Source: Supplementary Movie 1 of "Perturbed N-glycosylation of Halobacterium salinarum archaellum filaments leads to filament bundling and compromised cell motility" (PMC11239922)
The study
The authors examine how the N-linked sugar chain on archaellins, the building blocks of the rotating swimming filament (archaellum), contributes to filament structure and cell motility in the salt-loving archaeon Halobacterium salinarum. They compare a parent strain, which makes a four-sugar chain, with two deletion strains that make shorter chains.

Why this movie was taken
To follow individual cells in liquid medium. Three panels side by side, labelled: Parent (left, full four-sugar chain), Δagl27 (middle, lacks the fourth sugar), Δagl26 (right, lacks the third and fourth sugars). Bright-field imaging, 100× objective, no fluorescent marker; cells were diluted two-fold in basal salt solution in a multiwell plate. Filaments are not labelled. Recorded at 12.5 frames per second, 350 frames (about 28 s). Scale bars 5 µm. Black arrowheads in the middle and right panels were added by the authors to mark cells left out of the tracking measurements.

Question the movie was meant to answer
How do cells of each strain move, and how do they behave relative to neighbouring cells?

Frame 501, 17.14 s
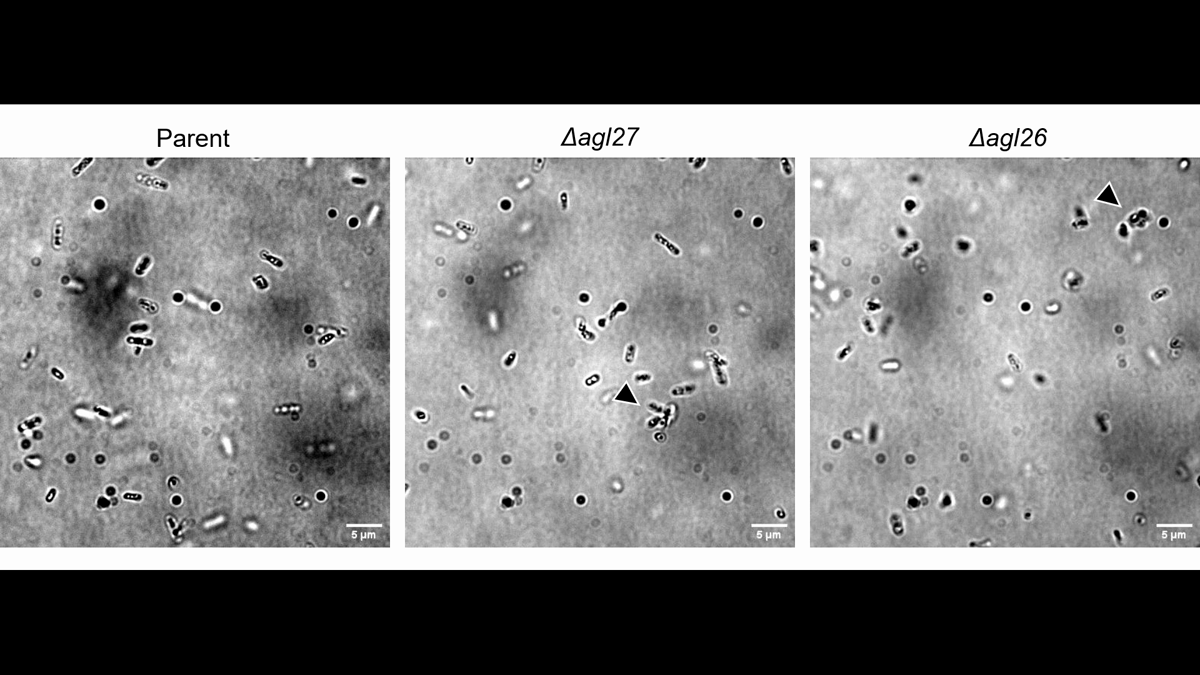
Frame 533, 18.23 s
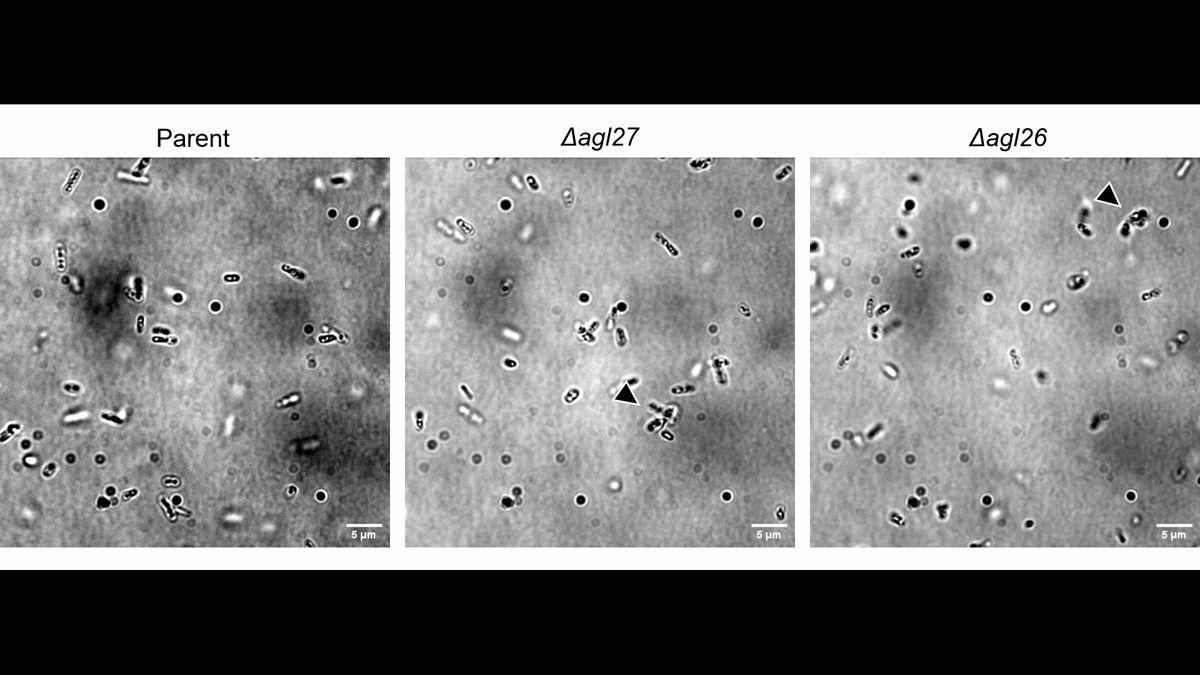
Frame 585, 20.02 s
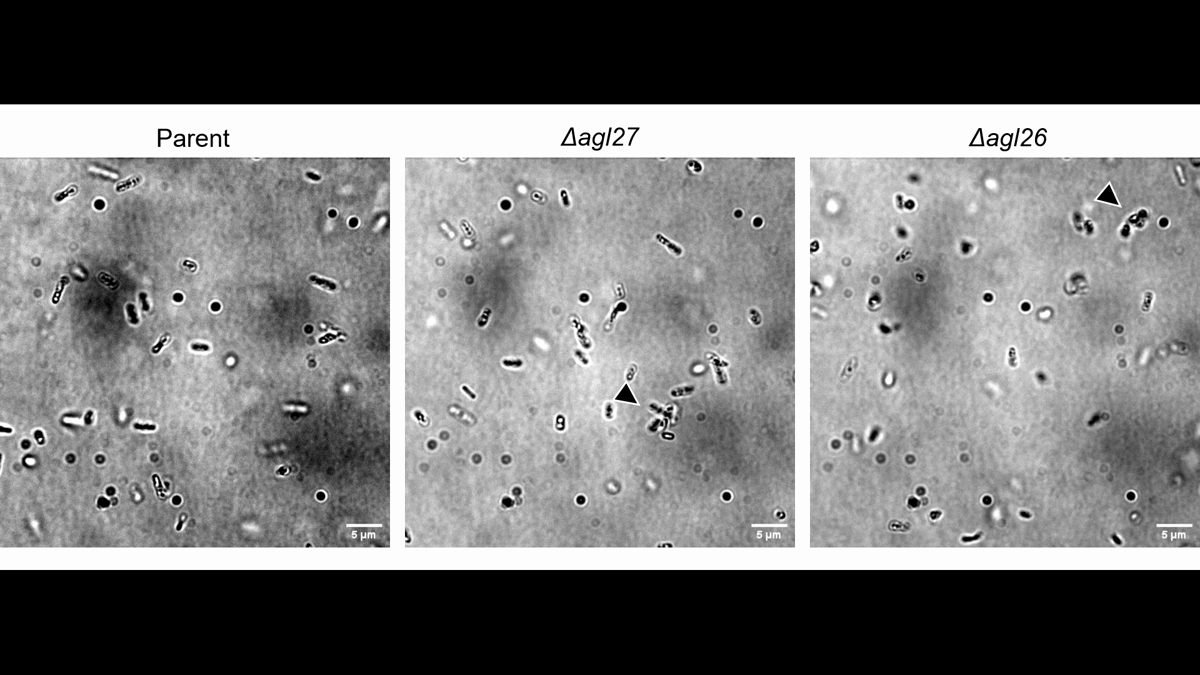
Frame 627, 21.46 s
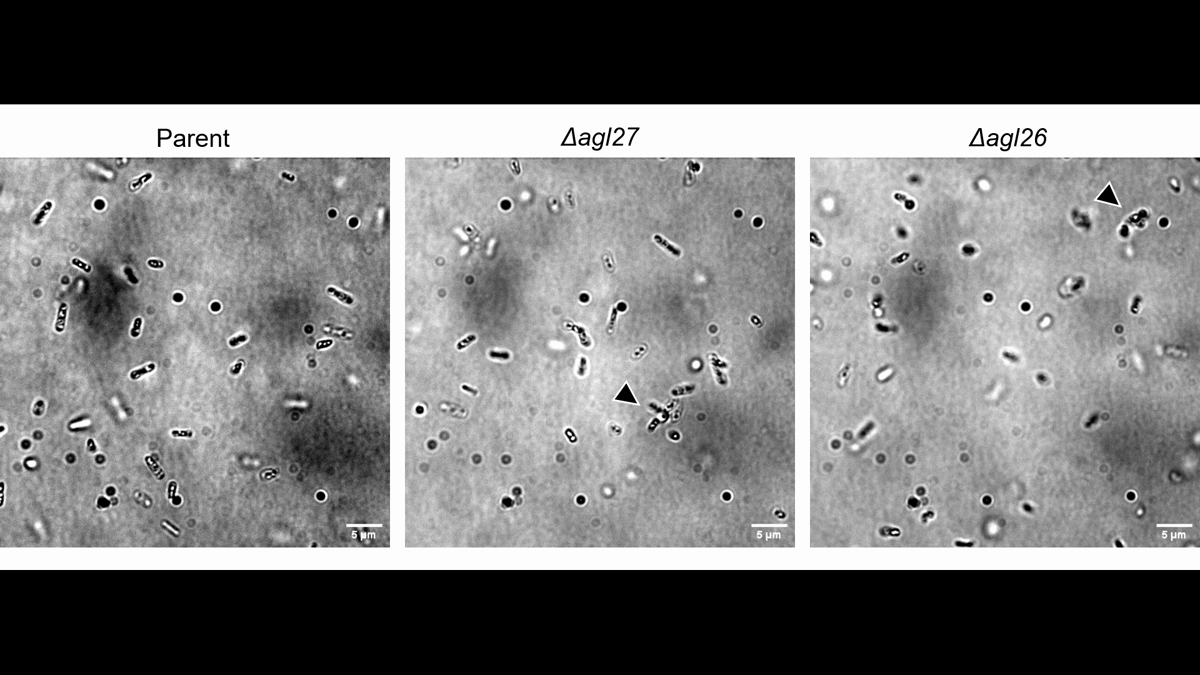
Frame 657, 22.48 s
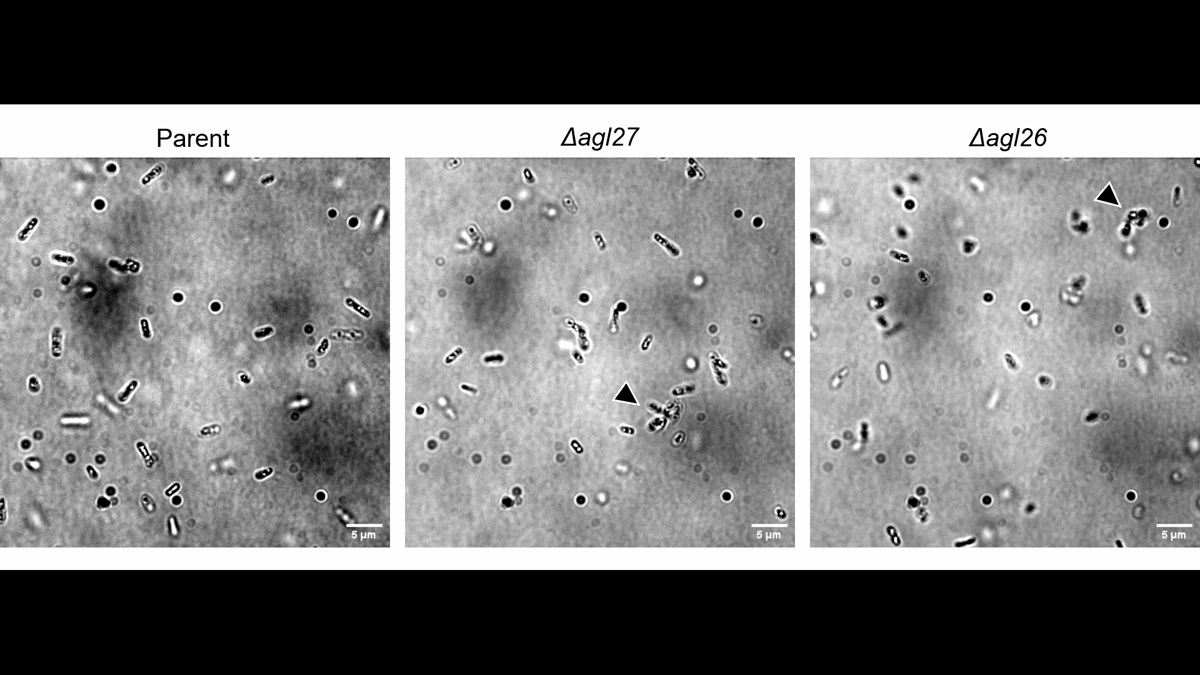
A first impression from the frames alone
A flat, irregular swimmer reveals body roll, giving a lower bound on its rate. Seen: the squarish cell switches from a narrow bar to a square with a patterned interior between 18.23 and 18.30 s, and again between 21.46 and 21.49 s, which are probably neighbouring source frames about 0.08 s apart. It travels at about 3 µm/s throughout, and the bar often lies along its path. A thin plate rolling about its swimming axis would look like this. Inference: a quarter turn within about 0.08 s means roughly 3 turns per second or more, and undersampling at 12.5 frames per second could hide a faster rate. From other work, the body counter-rotates against the archaellum, but an ordinary smooth rod hides its roll. A flat cell makes torque balance readable without a label. The triangular cell also flips quickly (pale triangle at 6.38 s, compact and dark at 6.51 s), but at 8.50 s it shows a bar across its path, so it may precess or tumble rather than simply roll.

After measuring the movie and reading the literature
Two flat archaeal swimmers visibly roll while swimming
In one movie, two flat, odd-shaped Halobacterium cells, one square and one triangular, flip repeatedly between broad face and thin edge as they swim; the triangle does so with clear regularity, which fits the body spinning about its swimming direction, although the filming is too slow to fix the true rate.

Halobacterium swims by turning archaella, so the body should turn the other way; a smooth rod hides that turn. The first reader saw a square parent cell switch between bar and square and read this as roll. The switching is real. Of the two flat cells examined, both alternate between face and edge, but only the triangle is firmly periodic. The test that would settle rate and cause, fast imaging with labelled archaella, cannot be run here.

After duplicates are removed the movie yields 350 frames at 12.5 Hz. The square alternates between a bar about 1 µm wide and a patterned face about 1.6 µm wide, often from frame to frame, while its length stays near 2.2 µm. The alternation is strong in the first half (lag-1 correlation -0.65, p<0.001) but weak in the second (-0.23, p=0.12), and no single width frequency holds over the run (p=0.18).

The triangle, which the first reader thought might tumble, is cleaner. Over 51 frames its width across the path swings between about 8 and 20 pixels while its length along the path hardly changes (CV 0.32 against 0.07). One sinusoid at 3.36 Hz explains 81% of width variance, against 38% at most in shuffles and 17% in simulated Brownian roll; mirror asymmetry repeats at half that, 1.69 Hz. Face, edge, mirrored face, edge is one turn of a plate. Static particles vary by 0.7-2.5% in area, so stage focus is not the cause. As a wider check, orientation wobble at 3.5 Hz or more appears in 9 of 34 moving and 0 of 68 still parent tracks, though 25 movers lack it and width periodicity overall is not enriched in movers.

Rates are known only modulo 12.5 Hz: 1.7 Hz or 10.8, 14.2 and so on for the triangle, tentatively 3.4-3.6 Hz or about 9, 16 for the square. 'At least three turns per second' is therefore not a general lower bound. A rough drag estimate favours the low values when set against 160 pN nm per motor; size and viscosity are assumed. Counter-rotation against archaella is inferred.

The source text passages, Fig. 5 and supplementary passages read do not mention roll. The nearest opened paper, PMC6534597, measured labelled archaella and tethered cells, not free bodies. Three likely older papers could not be read, so novelty is modest: an expected motion made visible in two cells of one strain.

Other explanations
1. Focus change alone. For: the square defocuses around source frames 247-260 and its measured width rises there. Against: static particles hold area to 0.7-2.5% (this tests stage focus, not a cell's own depth); the triangle stayed mostly dark through its face/edge/mirrored-face cycle. About 3% triangle, 10% square.

2. Brownian flipping. Estimated diffusion gives 11-15 degrees rms in 80 ms; simulated Brownian roll reaches R2 0.17 at most (99.8th percentile) against 0.81. About 1% triangle, 5% square, where periodicity is weaker.

3. Tumbling or wide precession rather than roll. Against: along-path length nearly constant (CV 0.07, 0.05). Some precession is compatible: the square's orientation wobbles near 3.4 Hz. Pure tumbling about 3% triangle, 8% square; roll plus some precession is likely.

4. Two cells side by side or a dividing pair, for the square (2 by 2 interior pattern). Not excluded; it would still be a flat body rolling.

5. Duplicate frames or encoding artefact. Excluded: duplicates removed, 350 distinct frames recovered.

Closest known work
Nearest opened: PMC6534597 (Iwata 2019; passages). Same species, bead-labelled archaella and tethered cells, constant 160 pN nm, upper limit about 25 Hz. What is left as new: a roll readout from the body outline of two free, unlabelled swimmers.
PMC4307647 (review; passages): archaella rotation seen with tethered halobacteria; tethered Sulfolobus cells rotate. Not free flat swimmers.
PMC12024892 (review; passages): no body-roll rate in the passages found.
PMC7478972, PMC12423643 (passages): 3D tracking of haloarchaea; no body roll found.
PMC7911496 (passages): triangular and square haloarchaeal cells in stationary phase, motility linked to rods. Same shapes, no roll.
Not opened, abstract openings only: PMC7617974 (Chlamydomonas rolls at 1-2 Hz), PMC13086583 (torque dipole of bacterial flagella drives discs). Same physics, other systems.
Not readable: Kinosita 2016 did not turn up; for Alam 1984 on square bacteria and Marwan 1991 the search or guessed ids failed. These, recalled from memory, may already describe body rotation, so absence in print is not established.

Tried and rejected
Results against or weak: square across-path width fit not significant (p=0.69 whole run, 0.09 and 0.27 in two cleaner segments); its third moment peaks at 5.3 Hz (p=0.02) in one segment and 3.6 Hz (p=0.12) in the other, so no consistent half-frequency; its a2c moment, another mirror-sensitive measure, peaks at 3.4 Hz over the whole run (p=0.017) but p=0.16 and 0.07 in segments; its covariance is not significant. Whole-run square width spectrum p=0.18. Triangle along-path spectrum not significant (p=0.64). Automatic width periodicity at all frequencies is not enriched among movers (6 of 34 vs 11 of 68). Many tests were run without multiplicity correction.

Method failures: absolute-contrast moments blurred the alternation; sinusoid fits near Nyquist gave impossible variance fractions above 1 and were dropped; the first static-particle control used wrong positions and was redone.

Mutants: fast orientation peaks in 3 of 9 moving and 1 of 71 still Δagl27 tracks, none of 68 Δagl26 tracks, of which only 1 moved; too few movers to compare strains. A third parent track with a 2.9 Hz width peak (frames 14-58) was not inspected by eye.

